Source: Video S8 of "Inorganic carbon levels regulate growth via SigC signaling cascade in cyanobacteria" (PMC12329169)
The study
The authors work with the cyanobacterium Synechocystis sp. PCC 6803 and ask how growth is adjusted to the available inorganic carbon. They compare a control strain (GT-T), a strain lacking the small ω subunit of RNA polymerase (ΔrpoZ), and lines isolated from ΔrpoZ cultures that carry an additional spontaneous mutation, growing each in ambient air or in air with 3% CO2.

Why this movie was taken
It belongs to a set following single living cells of each strain in each gas condition. This one is ΔrpoZ-S2 (no ω subunit, plus a G43V substitution in the protein Ssr1600) in ambient air. Cells were grown for one day in ambient air, diluted and filmed in a chamber at 32 °C under constant light (40 μmol photons m-2 s-1). Wide-field microscope with a DS-Fi3 camera; no fluorescent marker or dye is mentioned. Single panel, one image every 2 min for 14 h; clock is HH:MM. Scale bar 5 µm.

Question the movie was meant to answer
How do individual cells of this strain behave over 14 h in ambient air, in growth, division and integrity?

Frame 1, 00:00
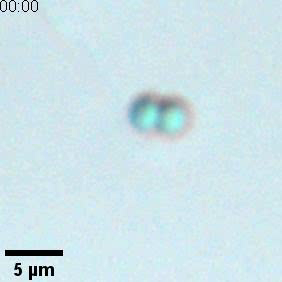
The system is *Synechocystis*, a roughly spherical cyanobacterium that fixes carbon photosynthetically. Thylakoid membranes carrying chlorophyll and phycobilisomes supply ATP and reductant, bicarbonate transporters accumulate inorganic carbon, and Rubisco in carboxysomes fixes the concentrated CO2. In air this concentrating mechanism must work hard, so growth has to be matched to carbon supply. In other work, RNA polymerase lacking ω recruits its primary sigma factor poorly and expresses carbon-concentrating and carbon-fixing genes less (PMC3985657), yet ΔrpoZ doubles almost as fast as its control in low carbon, in about 11 h (PMC4227741). Ssr1600 is a partner-switching protein studied with PmgA in high-light acclimation (work cited in PMC11863333), a type of switch that often controls sigma factors, so G43V may partly rewire transcription. The movie tests whether cells with both changes grow, divide and stay intact in air.

At the start, one cell is late in division or has just divided: two rounded lobes meet at a clear cleft, their centres only about 2 µm apart. In cyanobacteria, FtsZ guides septal wall synthesis inward at such a cleft. The image cannot show whether the septum has closed, and two separate cells sticking together is possible but less likely. Both lobes are similar in size, strongly contrasted and smoothly outlined, which suggests intact, pigmented cells; the bright centres probably come from light focused by the rounded cells, which are known to act as microlenses (PMC4758948), not from an organelle.

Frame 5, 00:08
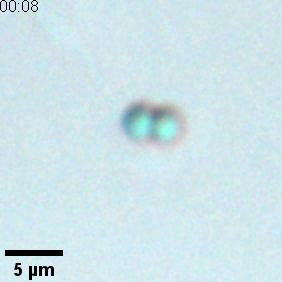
The pair stays joined and shows no measurable growth or further constriction over these eight minutes. Both lobes keep their size, the cleft keeps its depth, and the centres remain about 2 µm apart. That is expected: *Synechocystis* doubling takes many hours in other work, so carbon fixed in eight minutes would add too little volume to resolve here, and septal wall synthesis could continue unseen. The stillness therefore cannot yet separate slow growth from arrest.

Both lobes also keep their smooth outline and strong contrast, so neither shows signs of lysis. The pair shifts by just under 1 µm as a unit without changing its orientation, most likely through drift of the sample or stage rather than pilus-driven twitching. This shared shift fits daughters still held together by the wall or envelope, but does not show whether their cytoplasms have separated.

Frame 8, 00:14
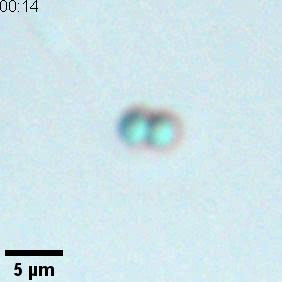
The two joined lobes still show no resolvable growth, further constriction or separation by 14 minutes. Their centres stay about 2 µm apart, and the cleft has the same depth throughout. If photosynthesis is feeding wall and membrane synthesis at a rate that takes many hours to double the cell, six more minutes would add well under the blur of each outline, so this is still no evidence of arrest or of carbon limitation.

Both lobes keep their contrast and smooth edges, with no swelling or sudden fading, so the envelope and pigmented thylakoids show no sign of failing. The pair moves slowly by about 0.6 µm, without rotating or one lobe pulling on the other. A faint background streak seems to shift roughly the same way, which modestly strengthens the case for sample or stage drift over pilus-driven motility. Whether the septum has closed remains unknown.

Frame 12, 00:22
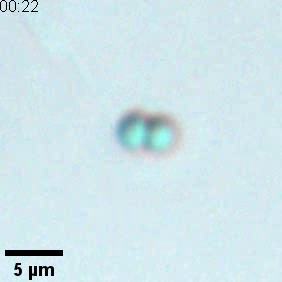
The paired cells show no resolvable growth, constriction or separation by 22 minutes. The lobes are still about 2 µm apart across an unchanged cleft, and any difference in spacing is within the blur. If this strain doubled in roughly 10 hours (a guess, since its rate is unknown here), 22 minutes would add only about 2–3% to each cell's volume, or under 1% to its diameter. That is tens of nanometres, below what these outlines can show, so the cells could be fixing carbon and building septal wall normally, or be stalled, and look the same.

Both lobes stay smoothly bounded and strongly contrasted, so neither envelope shows sign of failing. The pair moves about 0.4 µm without rotating, and the background streak appears to shift along with it, which again favours drift over pilus-driven twitching.

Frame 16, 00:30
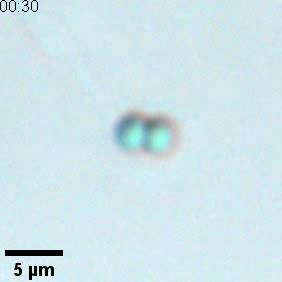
The pair is still joined at 30 minutes, with no resolvable growth, deepening of the cleft or separation. The lobe centres remain about 2 µm apart, and both lobes keep their smooth outline and strong contrast, so there is no sign of lysis or pigment loss. Half an hour is still only a small part of a cell cycle that takes many hours in other work, so carbon-limited growth, normal growth and arrest remain indistinguishable.

The pair moves only about 0.2 µm without rotating, less than in any earlier interval. That slowing probably reflects the sample settling or warming evenly in the chamber, and fits drift better than pilus-driven twitching, which would more likely start and stop or change direction. The daughters' steady spacing and orientation suggest that wall or envelope still holds them together, though whether the septum has closed remains unresolved.

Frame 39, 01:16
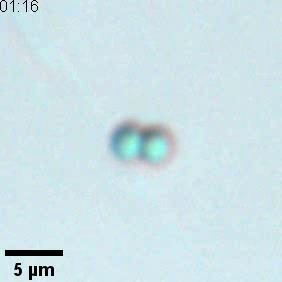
The daughters have probably begun to grow visibly by 01:16, although they stay joined and neither divides. Averaged over neighbouring frames, the pair is about 0.2 µm (3%) longer than at the start, its centres have moved from about 2.2 µm apart at 00:30 to 2.3-2.4 µm, and it absorbs about 7% more red light than at 00:30. If the strain doubled in about 10 hours (still a guess), 76 minutes would add about 9% to each cell's volume and 3% to its diameter, so the gain fits ordinary growth. It is small enough that a slight focus change could contribute, but rising absorption also suggests that new pigment accompanies new cell volume. Complete arrest is therefore less likely, and rapid enlargement is ruled out.

The cleft looks somewhat darker, but its notch is no deeper and its contrast varies with focus, so this is not good evidence of septal closure. Both cells keep their smooth outlines and dense contrast, which argues against lysis or gross pigment loss. The pair shifts about 0.9 µm as a unit, without a clear change in orientation, so passive drift remains likelier than twitching.

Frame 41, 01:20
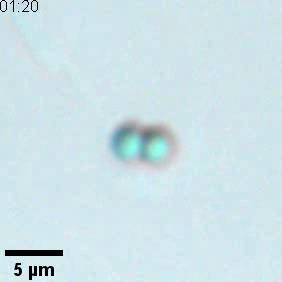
The two daughters show no resolvable growth, constriction or separation in these four minutes. Their centres stay about 2.4 µm apart, with any difference lost in the blur, and the cleft keeps its depth. At the guessed 10-hour doubling time, each cell would add only about 0.5% to its volume, or a few nanometres to its diameter, so photosynthesis and wall synthesis could be running or stalled and look the same here.

Both cells keep their smooth outlines and dense contrast, so there is still no sign of envelope failure or gross pigment loss. The pair moves by only about 0.1 µm, close to the average pace since 00:30, and keeps its orientation. That suits slow drift better than pilus-driven twitching, and the constant spacing fits daughters still held together by shared wall or envelope. Whether the septum has closed remains unknown.

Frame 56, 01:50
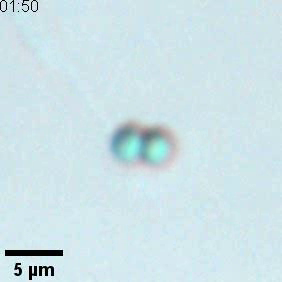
The daughter cells remain joined and intact, with no deeper constriction or separation between 01:20 and 01:50. Growth within these 30 minutes is barely above the blur, but the slow trend continues: the pair is now about 0.25 µm longer than at the start, and its centres are about 2.4 µm apart. At the guessed 10-hour doubling time, the cells would have gained about 13% in volume since the start and about 4% in diameter, close to what the outlines show. Slow growth therefore fits better than arrest, even though no single short interval proves it.

The pair now stays in place to within about 0.1-0.2 µm and does not rotate, so the earlier drift has largely stopped. Either the cells are not twitching with their pili or the chamber holds them still. The bright centre of one daughter looks slightly more elongated, but small focus changes could cause this, so it is not evidence of a new division plane. Smooth outlines and steady contrast still argue against lysis or gross pigment loss.

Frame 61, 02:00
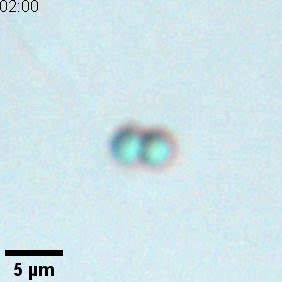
The daughter cells stay joined and intact between 01:50 and 02:00, with no resolvable growth, separation or deepening of the cleft. Their centres remain about 2.4 µm apart. At the guessed 10-hour doubling time, ten minutes would add only about 1% to each cell's volume, so carbon fixation and wall synthesis could be continuing or stalled without a visible difference.

One daughter's bright centre keeps a slightly elongated, slanted form through the interval, so this is more than a momentary flicker. The cell's outline shows no new notch, however, and uneven focusing of light by a cell pressed against its sister would look the same, so it is still not evidence of a new division plane. Both cells keep dense contrast and smooth edges, with no sign of lysis or gross pigment loss. The pair shifts by no more than about 0.2 µm and does not rotate, giving no sign of pilus-driven twitching.

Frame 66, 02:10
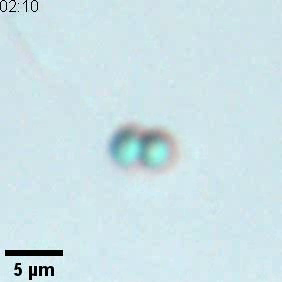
The daughter cells remain joined and intact between 02:00 and 02:10, too short an interval to show growth by itself, but the change since the start is now clear. The pair is about 6% longer, its outline covers about 8% more area, its centres have moved from about 2.1-2.2 to 2.4-2.5 µm apart, and it absorbs about 17% more red light. At the guessed 10-hour doubling time, each cell would have gained about 16% in volume and 5% in diameter, so the cells are growing at about that pace and arrest is unlikely.

The cleft is no deeper, and the slanted bright centre in one daughter persists without a matching notch in its outline, so there is still no sign of a new division plane. These cells had already spent a day in air, so their carbon-concentrating machinery was probably induced before filming. Steady enlargement from the first hours fits that, with no obvious lag from dilution or transfer to the chamber. The small shift of the pair, 0.1-0.2 µm, gives no sign of twitching.

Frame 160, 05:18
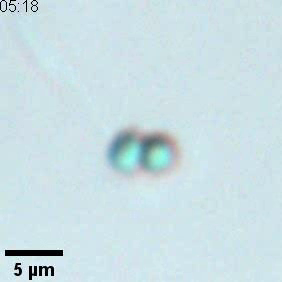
The daughter cells keep growing between 02:10 and 05:18. The pair is about 0.4 µm longer, its centres are now 2.6-2.7 µm apart, its outline covers about 11% more area, and it absorbs about 20% more red light. At the guessed 10-hour doubling time, each cell would gain about 24% in volume but only 7% in diameter, lengthening the pair by roughly 0.4 µm. Outline and pigment rising together fit new cell material built from fixed carbon; a slight separation of the daughters could add to the spacing but not to the absorption.

Neither cell has divided again. One daughter keeps its slanted, now more wedge-shaped bright centre, and its outline has no notch. *Synechocystis* daughters divide perpendicular to the previous plane in other work (PMC5310064), so this cell might be preparing its next division, but flattening against its sister is equally plausible. From about 04:00 the pair sways by a few tenths of a micrometre about every 30 minutes together with the background, which is movement of the chamber or stage, not twitching. Smooth edges and strong contrast show no sign of lysis or gross pigment loss.

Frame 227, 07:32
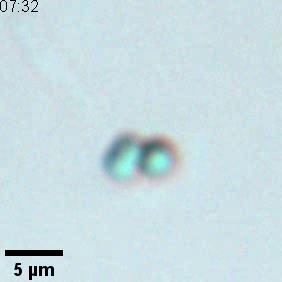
One daughter has grown and lengthened between 05:18 and 07:32, so photosynthetic carbon is evidently still being turned into new cell material in air. Its long axis, roughly parallel to the boundary with its sister, is about 6% longer, and its outline covers about 15% more area. The pair has also lengthened by about 0.4 µm, with centres now near 3 µm apart. This shape persists for the last half hour, so a passing focus change is unlikely.

The lengthening makes preparation for division more likely than my 05:18 note allowed, when I rated simple flattening as equally plausible. A septum across this axis would lie roughly perpendicular to the old one, as expected from alternating division planes in other work. FtsZ may already be assembling there, but no notch is visible.

The sister stays rounder and its outline enlarges only about 3%, either because its cycle lags or because it lengthens along the viewing direction. Both cells remain smoothly bounded and densely contrasted, with no sign of lysis.

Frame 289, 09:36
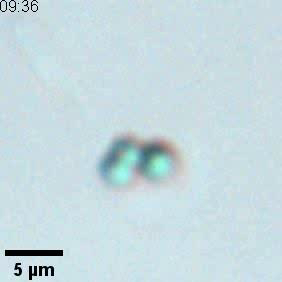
The longer daughter has begun its next division: since 07:32 it has changed from a smooth oval into a two-lobed cell with a shallow waist. Its bright centre now resolves into two spots about 1.5 µm apart, and the outer edge dents between them. The two spots are already separate by about 09:00 and stay so for the half hour that follows, so this is not focus flicker. Septal wall synthesis guided by FtsZ is probably drawing the envelope inward here, though closure cannot be seen.

The new waist lies roughly perpendicular to the old cleft, which supports the alternating planes suggested at 07:32; in other work every *Synechocystis* daughter examined divided perpendicular to its mother's plane (PMC5310064). Reaching division means this cell has obtained enough carbon in air to complete most of a cycle, about nine hours or more after the previous cleft was already deep.

The sister appears slightly larger but stays round with no notch, so its cycle lags or its division plane is hidden from this view. Both keep dense contrast and intact edges, with no sign of lysis.

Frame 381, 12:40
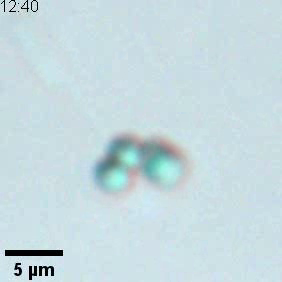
The daughter that was starting to constrict at 09:36 has carried its division much further, giving two rounded, similarly sized lobes. Their centres have moved from about 1.5 to 2.1 µm apart, and a dark cleft with notches at both ends now separates them. Spacing nears its final value between about 11:10 and 11:40 and then changes little, so inward septal wall synthesis has probably finished or nearly so, though cytoplasmic separation cannot be seen. The cell has gone from one deep cleft to the next in no less than about 11-12 hours, because the first cleft was already deep when filming began. Carbon fixation in air therefore supports a full cycle, at a pace near or somewhat slower than my guessed 10-hour doubling.

The sister is not arrested: its outline has grown by only about a fifth since the start, but it absorbs roughly twice as much red light, so much of its growth probably lies along the viewing direction. Between about 12:32 and 12:40 it changes from round to a slanted oval and its centre darkens sharply, too fast for growth. It is probably tilting, which would expose length previously hidden along the viewing direction, although a focus shift may contribute. It shows no clear notch. All cells stay attached, smooth-edged and pigmented, with no lysis.

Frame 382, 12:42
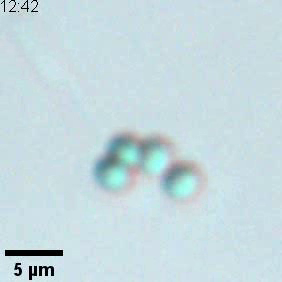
The sister cell now shows itself as two rounded cells, so it too has completed, or nearly completed, a division. Its slanted oval at 12:40 becomes two well-bounded bodies about 3.2 µm apart two minutes later, absorbing about equally. Septal wall synthesis cannot build two cells that fast. More likely the daughters were already stacked along the viewing direction, and the outer one has tipped out sideways, completing the tilt that began just before 12:40. A drifting cell arriving can be set aside: the group's total light absorption is the same before and after, where a fourth cell would have added about a fifth, and the remaining body is smaller than the oval was.

The neighbouring pair barely moves, so stage drift cannot explain this. Probably the last shared envelope partly gave way, letting crowding or gravity swing the daughter out. In other work some *Synechocystis* sisters move a few micrometres apart within 10-20 minutes of division (PMC5310064). Pilus pulling is unlikely, because the GT-T parent is a nonmotile substrain without thick pili (PMC10068330).

This favours a hidden division plane over a lagging cycle, the two options I left open at 09:36. Both original daughters have thus apparently divided within 13 hours in air, giving four pigmented, smooth-edged cells with no lysis.

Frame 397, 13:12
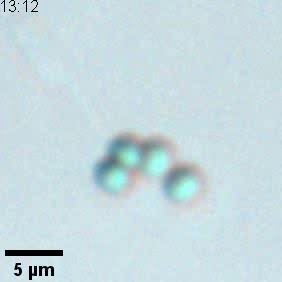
The four cells hold the arrangement they reached at 12:42, so the outward swing of the sister's daughter was a single quick step followed by rest. Over 30 minutes that daughter stays about 3.2 µm from its partner, and the neighbouring pair keeps its spacing of about 2.1-2.2 µm. All four shift together by only about 0.2 µm, as movement of the chamber would produce.

A free cell this size would diffuse many micrometres in that time, so the daughter is still held, probably by remaining envelope, sticky surface material or the chamber itself. The whole group has kept its place against the background for hours, so adhesion or confinement need not be special to this daughter. Its stillness fits partial release of the last link between daughters and gives no sign of active crawling.

No cell visibly enlarges or forms a new notch, as expected so soon after division: at the guessed 10-hour doubling, each would gain about 1% in diameter. Dense contrast and smooth edges persist, with no lysis.

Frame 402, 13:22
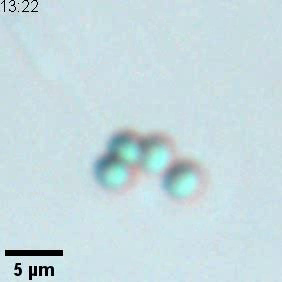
The four cells remain intact and show no resolvable growth, new constriction or separation between 13:12 and 13:22. At the guessed 10-hour doubling, each would gain only about 1% in volume, or roughly 10 nm in diameter, so carbon fixation and wall synthesis could continue unseen.

The outer daughter stays about 3.2 µm from its partner, roughly one cell diameter, so their surfaces are probably still in contact or nearly so. Leftover envelope or sticky surface polysaccharide could therefore hold it without a long tether, though the chamber may also confine it. All four cells shift together by about 0.4 µm without rearranging, which fits drift better than individual cells twitching with their pili.

The outer daughter's bright centre looks elongated, but its shape varies slightly with focus and its outline has no notch, so this is not evidence of another division. Dense contrast and smooth edges still argue against lysis or gross pigment loss.

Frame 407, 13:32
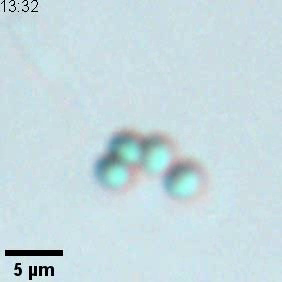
The four cells stay intact and in the same arrangement between 13:22 and 13:32, with no resolvable growth, new constriction or separation. The outer daughter is still about 3.2 µm from its partner and the neighbouring pair about 2.2 µm apart, while the group shifts together by only about 0.1-0.2 µm. Continued holding by surface contact or leftover envelope fits this, and there is no sign of pilus-driven twitching.

The elongated bright centre of the outer daughter persists throughout, so it is steadier than my 13:22 note implied. Its partner's centre is also elongated, and both lie roughly across the line joining the two cells. Recently divided daughters can be broader parallel to their septum, and early lengthening toward an alternating next division could look similar. Neither outline has a notch, however, and asymmetric focusing remains possible.

Dense contrast and smooth edges still argue against lysis or gross pigment loss.

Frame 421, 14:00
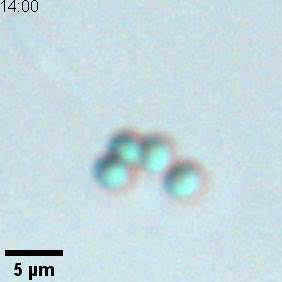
The four cells rest as an intact group, with no new constriction or separation between 13:32 and 14:00. At the guessed 10-hour doubling, 28 minutes would add about 3% in volume but only 1% in diameter; the group's red-light absorption rises by about 2%, which suggests that growth continues unseen in the outlines. The neighbouring pair stays about 2.2-2.3 µm apart and the outer daughter 3.2-3.3 µm from its partner, consistent with continued adhesion or confinement. The last two cells keep their elongated bright centres without notches, so a third round of division is not shown.

Over 14 hours in air, two joined cells became four, with no lysis or pigment loss; the lineage's total absorption roughly doubled, so pigment kept pace with division. One small lineage cannot show whether Ssr1600 G43V matters for this growth. In other work, ΔrpoZ without this mutation doubles in low carbon almost as fast as its control (PMC4227741), so growth in air may not need it.

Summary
*Synechocystis* uses photosynthetic ATP and reductant to concentrate and fix carbon, then turns it into new cytoplasm, membrane and wall until FtsZ-guided constriction divides the cell. At 00:00 two daughters met at an already deep cleft. They grew gradually almost from the start: the pair was about 3% longer by 01:16, 6% by 02:10 and 20% by 07:32, when one daughter was clearly elongated. That daughter showed a waist by about 09:00 and two lobes across a deep cleft by about 11:10-11:40. Its sister looked round until about 12:32, tilted, and at 12:42 appeared as two cells.

Light absorption supports the stacked-daughter reading. The sister absorbed roughly twice as much by 12:00 while its outline grew only about a fifth, its centre darkened sharply at 12:32-12:40, and the group's total absorption did not change when the two cells separated, so no cell drifted in. Four intact cells then held their arrangement to 14:00. The roughly 30-min sway from about 04:00 is shared with the background, so it is chamber or stage movement, not twitching; the GT-T parent is nonmotile (PMC10068330).

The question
The movie answers this well for one lineage: ΔrpoZ-S2 cells grew, divided and stayed intact in air. Two joined daughters (00:00) became four (12:42–14:00), with smooth edges and no lysis. Total red absorption roughly doubled over 14 h, an apparent doubling time near 14 h and faster, about 10 h, in the first three hours. Published cultures of ΔrpoZ and its control double in about 11 h in low carbon (PMC4227741), and single *Synechocystis* cells average 16.9 h per generation with wide spread (PMC5310064).

One daughter took no less than about 11-12 h from a deep cleft to the next, because the first cleft predates filming; the sister's division time is hidden, and septal closure cannot be seen. The paper's movies of GT-T, ΔrpoZ and ΔrpoZ-S1 in air also show cells growing to four or more without lysis, so this movie gives no sign that G43V is needed in air. The contrast lies in 3% CO2: two cells of the filmed ΔrpoZ group lyse within about 2.6 h, while the filmed ΔrpoZ-S2 cells divide and stay pigmented. With one field per condition, that is suggestive only.

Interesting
1. The sisters apparently divided in different planes, both roughly perpendicular to the old cleft: one in the image plane, the other along the viewing direction. Published tracking found every daughter dividing perpendicular to its mother's plane (140 of 140, PMC5310064), which still leaves each sister free to rotate about that axis. I am fairly sure for the first, moderately for the second. Three-dimensional imaging of FtsZ-GFP and labelled wall would test it.

2. The sister's daughter swung outward within about two minutes, then rested. The ΔrpoZ movie in air shows the same sequence: a dark, round sister opens into two cells between about 10:00 and 10:10. So this is not special to G43V. A last envelope link may have broken under crowding, leaving surface contact or polysaccharide to hold the cell. The speed is clear but the cause is a guess. Faster imaging with an outer-membrane dye, comparing polysaccharide mutants, could separate these causes.

3. The sister's two daughters absorb equal light (12:42–14:00), which suggests an even division; published sisters differ by only a few percent in size. Confidence is moderate, since neighbouring cells overlap in the image. Following many sister pairs with focal stacks would show whether equal pigment means equal volume and whether they divide again together.

